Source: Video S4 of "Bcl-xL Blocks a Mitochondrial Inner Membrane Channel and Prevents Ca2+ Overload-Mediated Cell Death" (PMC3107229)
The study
The authors overload cultured human SH-SY5Y neuroblastoma cells with calcium using the ionophore ionomycin, and study mitochondria and cell death in cells stably overexpressing Bcl-xL, a Bcl-2 family protein, versus empty-vector (Neo) controls.

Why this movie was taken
It shows Bcl-xL-overexpressing cells exposed to 2 µM ionomycin; Video S3 is the matching Neo control. Green is calcein, loaded as calcein-AM with a quencher (named as cobalt in one place and calcium in another) meant to leave signal only in the mitochondrial matrix. Loss of this mitochondrial signal is used as the readout of inner membrane permeabilization. Single panel, widefield epifluorescence, 100x oil objective. The methods state stacks of 10 Z-planes every 20 s over 30 min; the file has 50 frames, so the exact time per frame and the moment of ionomycin addition in the file are unsure. No clock or scale bar is visible in the first and last frames.

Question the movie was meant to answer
Does the mitochondrial calcein signal change after ionomycin in these cells, and if so when, where and in how many mitochondria?

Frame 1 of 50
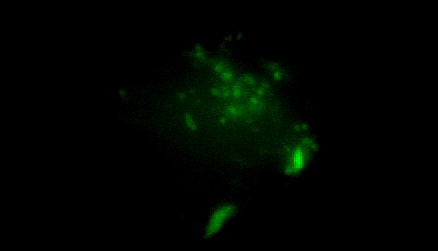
The SH-SY5Y cell still holds calcein inside membrane-bound compartments, so at least some mitochondria have an inner membrane tight enough to keep the dye in and the quencher out. Esterases cut calcein-AM and trap free calcein throughout the cell. The quencher, most plausibly cobalt, then darkens the cytosol and nucleus, while the intact inner membrane shields the matrix.

In the frame, short rods and dots, probably single mitochondria or small groups, crowd one side of the cell body, with a few scattered singly, over a faint haze of residual cytosolic or out-of-focus dye. Two much larger, brighter bodies at the periphery could be packed mitochondrial clusters, or calcein in another compartment or a neighbouring cell; they should not be counted as single mitochondria.

Ionomycin carries calcium across membranes, and energized mitochondria take it up through the uniporter. In many cells, matrix overload opens the permeability transition pore, which would release calcein and admit the quencher. Bcl-xL is best known for restraining Bax and Bak at the outer membrane, so the test is whether its excess alters this inner-membrane response. One frame cannot show whether ionomycin is already present. Later dimming must also be separated from bleaching and focus drift.

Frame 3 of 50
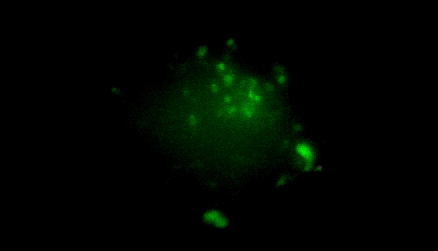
Most of the cell's mitochondria still hold calcein, so there is no sign yet of general inner-membrane permeabilization. Their shape may be changing: the lone rod beside the main cluster has become shorter and dimmer, and several blurred patches in the cluster now look like separate round dots. Calcium overload rounds and fragments mitochondria in many cells, through calcineurin and Drp1 or matrix swelling, but rods tilting or moving out of focus would look similar.

The haze across the cell body has risen, mostly in the latest frame. Some matrices may be leaking calcein faster than the quencher can silence it, but weaker cytosolic quenching, cell rounding or a focus shift could also explain this. Without matching loss of dots, it is not evidence of pore opening.

The two large peripheral bodies change outline within a frame, one shortening from elongated to compact and then two-lobed. They are probably flexible cell protrusions or deformable clusters, and remain poor readouts of single mitochondria.

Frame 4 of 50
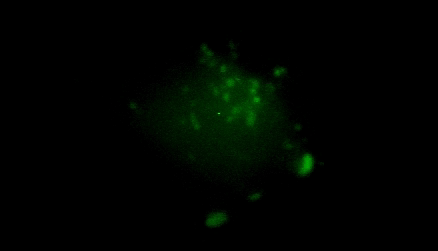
The mitochondria are still moving and changing shape while most keep their calcein, so this interval gives no clear sign of inner-membrane permeabilization. The lone rod beside the main cluster is elongated again after looking round one frame ago. Its earlier shortening was therefore probably tilt or flexing, which weakens my suggestion of calcium-driven rounding. The spot at the cell's upper edge now appears as a short chain, so it may have been several mitochondria, or one long one, seen end-on.

The dots, the two large peripheral bodies and the cytosolic haze all look dimmer. Compartments that do not share dye fade together just as a lone bright speck sets the top of the display range, so rescaling explains this better than leak or bleaching. The haze falls least, by about a sixth against roughly a quarter for the cluster and a third or more for the large bodies. Relative to the mitochondria, diffuse calcein is therefore still creeping up, and slow leak, weaker quenching or continued esterase cleavage all remain possible.

Small peripheral spots have shifted, one apparently toward the cell body. If they are the same objects, motor transport or a moving thin process could carry them.

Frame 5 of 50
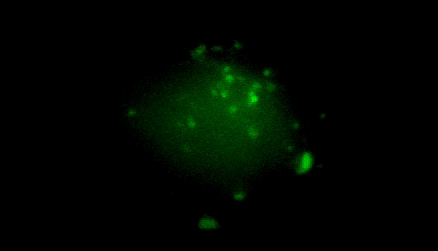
The cell's diffuse calcein, in cytosol and probably nucleus, has risen again, while most mitochondria still stand out above it. Part of the brightening is recovery from the dim previous frame, because the clustered mitochondria brighten too. The haze nevertheless gains far more than the large peripheral bodies, one up by about a fifth and the other hardly changed, so uniform illumination or display scaling cannot explain all of it. Some matrix calcein may be escaping, but the quencher should darken it. Weaker cytosolic quenching, for example if ionomycin disturbs the quencher ion, continued esterase cleavage, or cell rounding and refocusing could raise the haze without any pore opening.

Several mitochondria look more compact: the lone rod is short again, the long patch at the cluster's lower end is rounder and has shifted, and two faint central spots are now one. The rod has already reversed once, so tilting or flexing remains likely, though early calcium-driven rounding is possible. The missing central spot may have merged, moved or left focus, so it does not count as calcein loss.

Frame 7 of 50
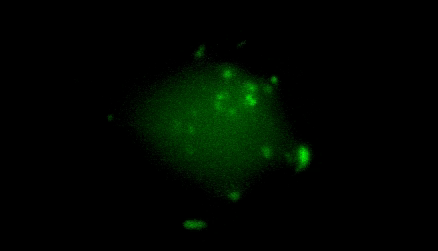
Most bright mitochondria in the main cluster still hold calcein, so this cell shows no general inner-membrane permeabilization, but fewer stand out clearly. Diffuse calcein rises slightly again, mainly in the central and lower cell body, while the mitochondria away from the cluster fade against it and several small peripheral spots disappear. Some matrices may have leaked. But the two dots at the cluster's top now look like one, and the peripheral spots shifted before they were lost, so fusion, overlap or movement out of focus could also explain the lower count.

The mitochondrial patch at the cluster's lower end keeps its calcein as it moves steadily outward toward the nearby large body. Motor transport could carry it, or the cell body may be changing shape around it: the cell's flank there now looks more indented. Retraction or rounding that thickens the centre would also raise the haze without pore opening. The rounding of this patch that I noted earlier now looks transient, since it has elongated again.

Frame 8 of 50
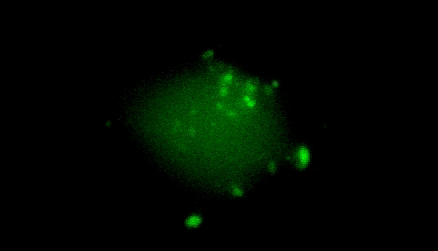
Calcein stays in the brightest mitochondria as they shift, so this interval adds no evidence of widespread inner-membrane permeabilization. In the main cluster, two bright dots draw closer together, probably through motor transport or deformation of the cell, while the neighbouring pair barely moves. Their calcein is still distinct, which argues against leak in these mitochondria.

The patch near the lower flank has moved farther outward and dimmed. Matrix leak is possible, but its motion makes defocus just as likely. The flank beside it has filled out again, which weakens my earlier suggestion of retraction; the cell edge is probably flexing, and may carry the patch with it. Diffuse calcein extends into this region without a clear further rise at the cell's centre.

The lower large body shortens and brightens, as expected if a flexible object compacts or tilts and stacks more dye along the light path. Brightness here can therefore change without calcein crossing a membrane.

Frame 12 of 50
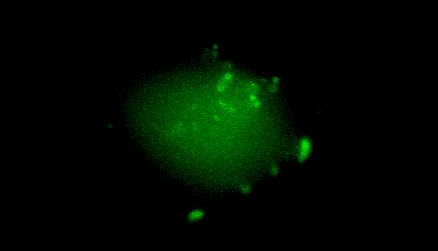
Diffuse calcein continues to build up through the cell body, unevenly but clearly brighter by the end, while the main mitochondrial cluster keeps its calcein. Mitochondria there lose contrast mainly because the cytosol brightens around them. The pause in the central rise I noted earlier was temporary. The large peripheral bodies do not brighten in parallel, so a uniform illumination change remains unlikely. Slow leak from some matrices, weakening quenching and continued dye release by esterases could each contribute, as could cell thickening.

The patch that travelled out from the cluster has stopped at the cell's flank, where it stays compact and still holds calcein. Its dimming on the way is therefore better explained by movement through focus than by leak.

The central mitochondria argue against permanent calcein loss: two fade almost into the haze, then return as a short oblique chain, with a third dot nearby. A matrix that had emptied through a pore should not refill so quickly, so movement through focus is likelier.

The spot beyond the upper edge breaks into several dimmer dots. This may be fragmentation or calcein loss, but a flexing process that spreads its contents apart would look alike.

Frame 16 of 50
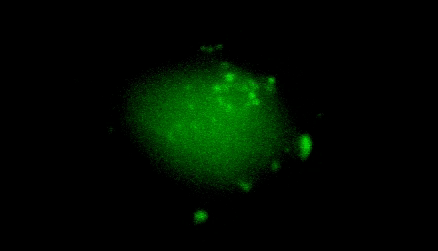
The bright cluster mitochondria still hold calcein, so the inner membrane remains tight enough there to retain dye. Diffuse calcein ends higher across the cell body, but after a dip one frame before the end. The mitochondria fluctuate over the same frames, so part of this step may be focus or illumination. The longer rise still fits weakening quenching, continued esterase cleavage or slow leak, and contrast keeps falling without matching loss of dots.

The two joined mitochondria at the cluster's top separate early and stay distinct, which fits overlapping organelles moving apart, though fission is possible. The central chain persists as two dots. The third dot nearby fades, returns, then sinks almost into the haze, so its loss is not secure evidence of permeabilization.

Beyond the upper edge, the scattered dots realign into a short row that keeps its calcein. This favours a flexing process over the calcein loss I considered earlier. The lower large body rounds up and dims, again probably by reshaping or tilting.

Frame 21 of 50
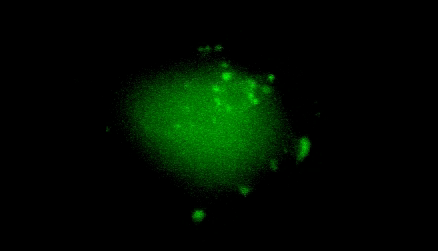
The mitochondria are coming to rest. Across these frames the cluster nearly keeps its pattern, whereas at the start of the movie it rearranged within a frame or two; the settling has been gradual. Calcium does arrest mitochondrial transport in neurons, with Miro as the sensor (PMC4211407), so rising calcium may have stalled the motors here, though falling ATP or a steadier cell could also still them. Most clustered mitochondria still hold calcein, so their inner membranes remain closed to the dye. Cytosolic calcein creeps up only slightly, and the bright dots brighten about as much.

Beside the cluster, the dim mitochondrion under the edge dot separates from it and becomes a broad, round, pale spot. Calcium-driven matrix swelling would dilute the trapped calcein and look like this, but so would a mitochondrion slightly out of focus. Fainter material between the cluster's bright dots sinks into the haze, leaving fewer, more discrete spots. A few individual matrices may have leaked there, or may have moved or merged.

Deeper in the cell body, one faint dot brightens then fades while another becomes clearer, so single losses remain unreliable. The row beyond the upper edge draws together, then parts into a pair and a single dot, keeping its calcein, consistent with flexing.

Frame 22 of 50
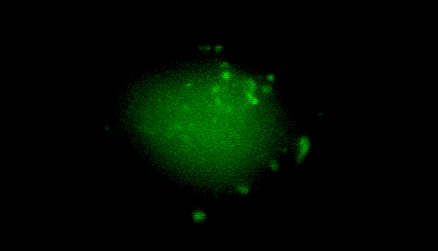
Calcein dims almost everywhere in this single step, in the cytosolic haze, the central mitochondria and both large peripheral bodies. A loss shared by compartments that do not exchange dye points to illumination, focus or display scaling rather than inner-membrane opening. Pore opening should empty particular matrices while neighbours stay bright, and the main cluster keeps its bright mitochondria. The large body beside the flank falls most, by about a quarter against roughly a seventh for the haze, so it may be losing dye or focus on its own.

The central pair and the dot beside them fade most among the mitochondria, toward the level of the haze. Some leak there is possible, but these mitochondria have faded and returned before, so the loss is not yet secure. Meanwhile a small dot near the upper flank, barely visible one frame ago, sharpens, probably as a mitochondrion moves into focus.

In the outer part of the cluster, two dots now look joined and the material above them forms a curved band, more likely overlap or bending than fusion in one frame. The pale round mitochondrion beside the edge dot persists with its calcein, so if it is swollen, its inner membrane has not released all its dye.

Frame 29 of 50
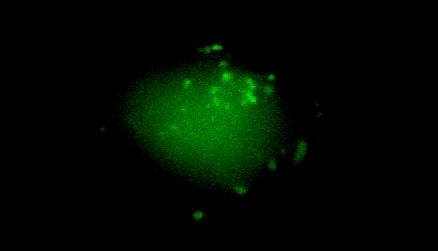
The mitochondria keep their calcein and several stand out better than before, so inner membranes in this cell still show no general opening. The central pair and the dot beside them, which had sunk toward the haze, are distinct again by the end. That makes the leak I allowed for one step ago unlikely, and focus or illumination the better explanation. The small mitochondrion near the upper flank grows and brightens from midway, and a dim spot appears beside the cluster's joined dots. Both probably moved into focus, since a leaking matrix would fade.

The curved band resolves into separate dots, supporting overlap or bending over fusion. The pale round mitochondrion remains pale but has not emptied.

Diffuse calcein shows no sustained further rise, so whatever fed it may be slowing. The large body beside the flank dims progressively while clustered mitochondria stay bright. Uniform bleaching cannot explain this; dye loss there, thinning or defocus could, but it does not report on single mitochondria.

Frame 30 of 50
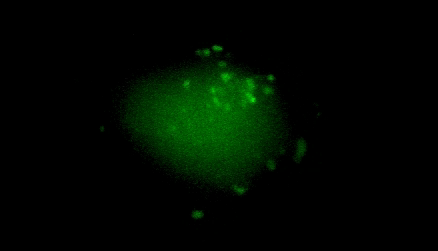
Calcein dims across nearly the whole field in this one step: in the cytosolic haze, the clustered mitochondria, the small mitochondrion near the upper flank and the large peripheral bodies. Haze, cluster and large bodies all lose about a fifth to a sixth together, which points to illumination or display scaling rather than inner-membrane opening, and is more uniform than a focus shift would give. The similar dip eight frames ago was followed by recovery of the central mitochondria, so one dim frame cannot count as permeabilization.

The brightest cluster mitochondria still stand above the haze, and the pale round one beside the edge dot keeps its calcein. In the central pair, the upper mitochondrion loses its faint side extension and looks more compact, probably through tilting or a neighbour leaving focus. The faintest dots deeper in the cell nearly merge with the haze; a few may have leaked, but they have the least contrast to lose. Beyond the upper edge, the row spreads into clearer separate dots that keep their dye, again consistent with a flexing process.

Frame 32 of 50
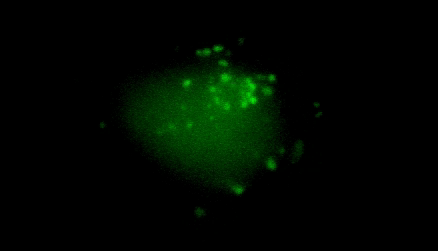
The mitochondria still retain calcein, and more of them now stand out than two frames ago, so the inner membranes remain closed to the dye in most that can be followed. The clustered mitochondria and the one near the upper flank brighten, and several dots deep in the cell body emerge from the haze. This removes most of the support for the leak I allowed for in the faintest dots.

The cytosolic haze looks darker, mostly in the last step, but this is probably not loss of cytosolic calcein. Its graininess suggests that it gives off about as much light as before, and the display probably scales down as the mitochondria sharpen and brighten. Small peripheral spots also appear while both large bodies dim, so a shift of focus toward the mitochondria's level is the likeliest cause.

The round mitochondrion beside the edge dot stays broad and pale as its neighbours sharpen. That slightly favours swelling over defocus, though it may lie at another depth.

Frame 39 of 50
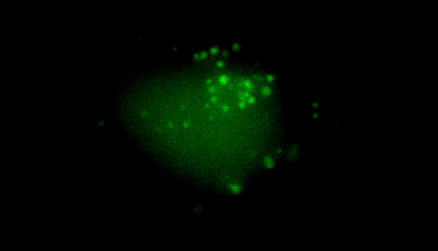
One mitochondrion appears to lose its calcein all at once. The bright one near the upper flank holds its dye and position through most of the interval, then vanishes within the last frame step, while its neighbours stay bright. Unlike the shared dips, this is local and abrupt, as expected if calcium overload opens the permeability transition pore or ruptures the inner membrane: calcein escapes, the quencher enters, and no bright puff need follow. A sudden move out of focus is still possible, since this mitochondrion also appeared mid-movie; continued absence would strengthen the case for permeabilization.

Most other mitochondria keep their calcein, so any opening is isolated. Several become rounder: the one just outside the upper edge goes from clearly elongated to circular, and the upper-flank one had also rounded up several frames before it vanished. In fibroblasts given another calcium ionophore, mitochondria turn from threads to balls just before losing calcein (PMC4879635), so the same sequence is plausible here, though tilting can also shorten a rod. The mitochondrion beside the edge dot stays about one and a half times as wide as that dot and keeps its calcein, which fits a swollen but closed matrix or an organelle at another depth.

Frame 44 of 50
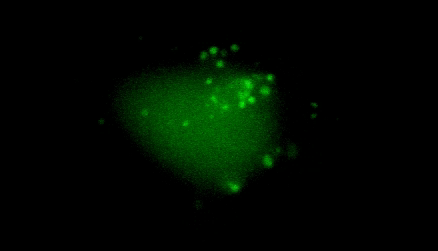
Individual mitochondria are now losing calcein one after another, each abruptly, as expected if inner membranes open independently under calcium load. The end dot of the row beyond the upper edge disappears first, then a cluster mitochondrion fades to a trace. One step later the brightest one, at the cluster's top, vanishes within a single frame while close neighbours keep their dye and positions. A faint dot deeper in the cell also sinks into the haze, less securely. The mitochondrion lost earlier near the upper flank has not returned, which strengthens the case for permeabilization over defocus.

The permeability transition pore is the likely route, though rupture after swelling would look the same. Most of the cluster still retains calcein, so opening is staggered and partial despite excess Bcl-xL; whether Bcl-xL limits it requires the Neo control.

Cytosolic calcein ends about a sixth higher relative to the surviving mitochondria; the rest of the apparent brightening is shared by them and is probably display scaling. Released matrix dye may contribute, but the rise spans the cell and starts before the brightest mitochondrion empties, so weakening quenching may matter too.

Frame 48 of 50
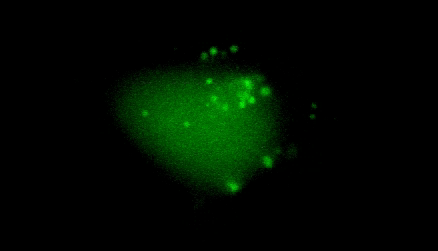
More mitochondria lose calcein abruptly and one at a time, so the staggered inner-membrane opening continues. The rounded mitochondrion just outside the upper edge goes first, within one frame step, leaving a broader, faint patch that fades by the next frame. Calcein escaping into a narrow process, then diffusing away or being quenched, would look like this; sudden defocus could also blur it, but the mitochondrion does not return. In the last step the cluster's edge dot vanishes while its neighbours keep their dye and positions. A dim spot far beyond the opposite flank is lost then too, less securely. The faint dot deeper in the cell that I had listed as a possible loss shows again midway, then sinks once more, so it cannot count as permeabilization.

The broad, pale mitochondrion beside the edge dot still holds its calcein, so if it is swollen, swelling alone has not opened it. Most of the cluster is retained, so each organelle probably reaches its own calcium threshold for pore opening.

Cytosolic calcein gains on the surviving mitochondria through the interval. The survivors also brighten in the last step, so part of that jump is display scaling or illumination. Dye from the emptied matrices may add to the rest, as may weakening quenching.

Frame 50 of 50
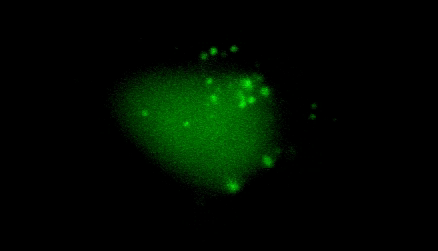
Inner membranes keep opening one at a time to the end of the movie. In the first step a mitochondrion on the inner side of the cluster, the lower one of the central pair, sinks into the haze while its partner keeps its calcein. It had begun to dim one frame earlier, after holding steady contrast for some fifteen frames, and it is still missing in the last frame, so permeabilization is likely despite its early fading and return. In the last step a dot in the middle of the cluster vanishes between neighbours that stay bright and in place; no later frame can confirm this one. The edge dot lost earlier stays lost.

Cytosolic calcein does not rise further and ends slightly lower, so part of its last jump was probably fluctuation.

Most trackable mitochondria, including the broad, pale one, still hold calcein at the end. Loss here is late, abrupt and incomplete, consistent with each organelle reaching its own calcium threshold for pore opening. Inner membranes can therefore probably open despite excess Bcl-xL. In the matching Neo movie nearly every bright spot loses calcein within about fifteen frames, so Bcl-xL may limit the spread of opening, but this compares only one cell with another.

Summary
Esterases trap calcein in the cell, the quencher darkens the cytosol, and a tight inner membrane protects the matrix signal. Ionomycin brings in calcium, which energized mitochondria take up; in other cells, overload opens the permeability transition pore.

Through frame 38, most trackable mitochondria kept calcein. Shared dips at frames 4, 22 and 30 affected unconnected compartments together, as expected from illumination, focus or display scaling; each frame appears scaled to its own brightest point. Diffuse calcein rose strongly over the first 16–21 frames. Its apparent fall by frame 32 was mostly rescaling as mitochondria sharpened, and it rose again from about frame 41. Early on the mitochondria rearranged from frame to frame; by about frame 20 they had nearly stopped, and rods gave way to mostly round dots.

From frame 39, single mitochondria lost calcein abruptly, one or two at a time, to the end. At 20 s per frame, onset is about 12–13 min into the file; if 50 frames span 30 min, about 23 min. Most still held calcein at the end.

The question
Largely answered for this cell. Mitochondrial calcein does change, but late and in a minority: about eight or nine of roughly 25 trackable spots between frames 39 and 50, in the cluster, near the upper flank and beyond the upper edge. The best cases are the upper-flank mitochondrion (present in frame 38, gone in 39) and the cluster's brightest top mitochondrion (present in 42, gone in 43), because neighbours stayed and neither returned. The far faint spot (lost at 48) and the mid-cluster dot (lost only in 50) are weakest.

In the matching Neo movie, 40 of 41 tracked spots lost calcein between frames 31 and 46, and its cytosol brightened with the losses. Bcl-xL may therefore limit or delay opening. This is one cell each, with unknown ionomycin times and different display scaling, so it is suggestive only.

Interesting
1. Diffuse calcein rose many frames before the abrupt losses (frames 1, 7, 21), whereas the Neo cytosol stayed flat until its mitochondria emptied. Weaker quenching, ongoing esterase cleavage, slow leak or a focus change are possible. The rise relative to the mitochondria is certain, its cause is not. Test: a vehicle control, cyclosporin A, and a separate cytosolic marker with quencher measured.

2. Mitochondria stopped moving, and two that later vanished (upper flank, outside the upper edge) had become rounder first. Calcium arrests mitochondrial transport through Miro in neurons (PMC4211407), and in fibroblasts given another ionophore, balls replace threads just before calcein is lost (PMC4879635). The order is seen; the cause is a guess, and without a movie before ionomycin the stop cannot be tied to calcium. Test: image matrix calcium, potential and calcein together.

3. Neighbouring mitochondria opened independently, with no visible wave, so each may have its own calcium threshold. An ionophore can also carry cobalt into the matrix and quench calcein without pore opening, as A23187 probably does in heart cells, where ionomycin did not lower calcein (PMC5487341). Abrupt single losses fit opening better. Test: cyclosporin A and a calcein signal without cobalt.

